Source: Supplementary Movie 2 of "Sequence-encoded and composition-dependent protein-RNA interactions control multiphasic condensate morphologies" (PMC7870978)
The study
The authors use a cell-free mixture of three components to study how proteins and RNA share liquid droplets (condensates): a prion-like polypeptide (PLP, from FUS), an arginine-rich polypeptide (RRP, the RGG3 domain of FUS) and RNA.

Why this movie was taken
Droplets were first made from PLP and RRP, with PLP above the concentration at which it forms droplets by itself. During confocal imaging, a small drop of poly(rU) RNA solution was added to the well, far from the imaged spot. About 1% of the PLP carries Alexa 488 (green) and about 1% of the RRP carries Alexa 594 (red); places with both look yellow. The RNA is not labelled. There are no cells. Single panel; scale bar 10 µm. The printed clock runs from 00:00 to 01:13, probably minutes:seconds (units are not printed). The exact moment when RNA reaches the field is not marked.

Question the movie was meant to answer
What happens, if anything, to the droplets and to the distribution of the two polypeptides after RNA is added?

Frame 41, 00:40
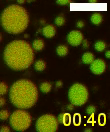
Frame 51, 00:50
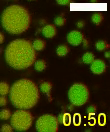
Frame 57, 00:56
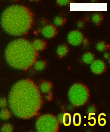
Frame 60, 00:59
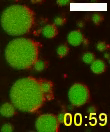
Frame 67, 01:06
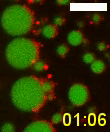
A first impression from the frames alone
RRP-rich patches switch on nearly together although RRP loss was strongly staggered. Seen: RRP loss begins on one side by about 00:30 and reaches the large droplets well over ten seconds later. RRP-rich specks and rims, in contrast, are first clear on droplets across much of the field within roughly 00:47–00:52, and on the largest by 00:52–00:56. The earliest-emptied droplets spend many seconds losing RRP with no visible patch. Inference: extraction and re-condensation may be two steps. RRP would first leave as soluble complexes, then condense once RRP and RNA in the shared solution cross a threshold such as charge balance. Known from other work: peptide–RNA mixtures condense only within a window of charge ratio.

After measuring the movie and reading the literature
Red rims form late, over a shortened time
In one movie of protein droplets reached by a front of RNA, all 17 droplets measured lost some of their arginine-rich protein before a red rim could be detected, and the rims appeared over a shorter time span than the losses, though not all at once.

The first reader proposed that arginine-rich protein (RRP) leaves droplets one after another, while red patches switch on nearly together. The main limits come first: the only other movie does not show this compression, one onset measure disagrees with it, and nothing here measures RNA.

Red is displaced about 0.7 px to the right of green, so rims were measured beyond a null built from each droplet's green image. A rimless movie passed through H.264 gave no crossing in 17 droplets.

RRP loss sweeps from right to left. The 90% level is reached at frames 27-41, the half level at 42-57. Rims cross threshold at frames 42-51. In 17 of 17 droplets the rim follows the 90% level, by 9-20 frames. In 14 of 17 it is later than expected if rim material simply grew with RRP lost; three droplets are not. Extraction before visible condensation is therefore well supported here.

Near-simultaneity is only partly right. Rim time follows loss time with slope 0.39 (0.21-0.67) and keeps front order (rho 0.74). Synthetic movies gave 0.84 or more for a constant delay at the same threshold, at most 0.26 for simultaneous onset, and values around 0.4 for half compression. Yet the order depends on the edges of the field: 11 droplets, without the four large left ones and two early right ones, show none (p 0.36). A hinge fit instead gave 0.8 (0.4-1.1), and back-extrapolation 0.70, both nearer a constant delay. Droplet size does not account for the trend once loss time is included.

In Movie 1, red droplets follow RRP loss in all 8 strips, but with slope about 1.1 on half-loss, so the delay repeats and the compression does not. Composition and readout differ.

A joint need for local RNA and outgoing RRP would explain why left droplets, still about 70% full, wait least. This is untested. Against a soluble first stage, red in the gaps did not rise before rims, and the paper's Fig. S21 shows this peptide condensing with RNA down to ratios near 0.01. Both are indirect, since dilute RRP may be invisible and concentrations differ.

The source paper, the nearest known work, already reports RRP exit followed by RRP-RNA droplets, plots it in Fig. 2b, shows this field in Fig. 3a and tells reviewers that red droplets emerge from the surfaces. Figs S16, S17, S20 and S21 add no onset timing. What remains is a modest kinetic detail, in frames, from one movie; the printed clock and the figure labels do not agree throughout.

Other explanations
1. One shared-solution threshold, crossed everywhere together (first reader). For: spread nearly halved; 11 of 17 droplets show no detectable order. Against: order over all 17 (rho 0.74); slope 0.39 against at most 0.26 in simulation; no red rise in the gaps. Fig. S21 shows the window is very wide. About 0.2.

2. Constant delay behind the front. For: hinge slope 0.8 (0.4-1.1); Movie 1 slope about 1.1 against half-loss. Against: simulations with zero delay, or delay from 90%, 75% or half-loss, return higher slopes than measured. About 0.25.

3. Large droplets show rims sooner because they are brighter. For: size and position are linked; lag against radius rho -0.46, p 0.06. Against: radius has no effect once loss time is included (0.00, SE 0.19), and 9 small droplets give slope 0.20 (-0.08 to 0.80), too uncertain to decide. About 0.15.

4. One step: rim grows in proportion to RRP lost. For: 3 of 17 fit or are earlier. Against: 14 of 17 later; rendered model slope 0.74, lag 7 frames. About 0.1.

5. False edges from channel offset or compression. 0 of 17 crossings in no-rim movies. About 0.05.

6. Preformed red droplets drift in and stick. Clear mainly after frame 65, too late for the first rims; small ones cannot be excluded. About 0.05.

These can overlap.

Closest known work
Nearest: PMC7870978 (source, opened). Same system and movie; RRP exit first, RRP-RNA droplets after, rims on the surfaces. Left as new: the per-droplet lag and the roughly two-fold compression, in one movie.

PMC8894376 (opened in passages): RNA displaces alpha-synuclein from prion protein droplets; multiphase droplets above a threshold RNA concentration. Same: competition and a threshold. Differs: endpoints, no front kinetics.

PMC9934772 (opened in passages): demixed protein-RNA condensates from mismatched timescales. Same: kinetics matter. Differs: no displacement front.

PMC8045028 (not opened, search abstract only): condensation of cationic proteins between two anion concentrations.

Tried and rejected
- Maximum over eight sectors as the rim measure: picked up neighbours (L1 at frame 38); replaced by fixed RNA-facing sectors.
- Hinge onset (slope 0.8): went against compression; not preferred, because a null misfit proportional to loss would also give a slope near 1, but still reported.
- Back-extrapolated ramp: slope 0.70 (0.31-1.36), disturbed by slow ramps in s11 and r15; also nearer a constant delay.
- First synthetic rims were too weak; amplitude raised in a check. The half-loss delay model failed there and was rerun in a check.
- Subsets: without L1-L4 slope 0.27 (-0.08 to 0.70), p for order 0.10; without r13-r16 0.42 (0.16-0.84); unmerged droplets only 0.41 (0.14-0.80).
- A check returned nothing; rerun as a check.
- Not possible here: labelled RNA, RNA dose, a true repeat of this condition.

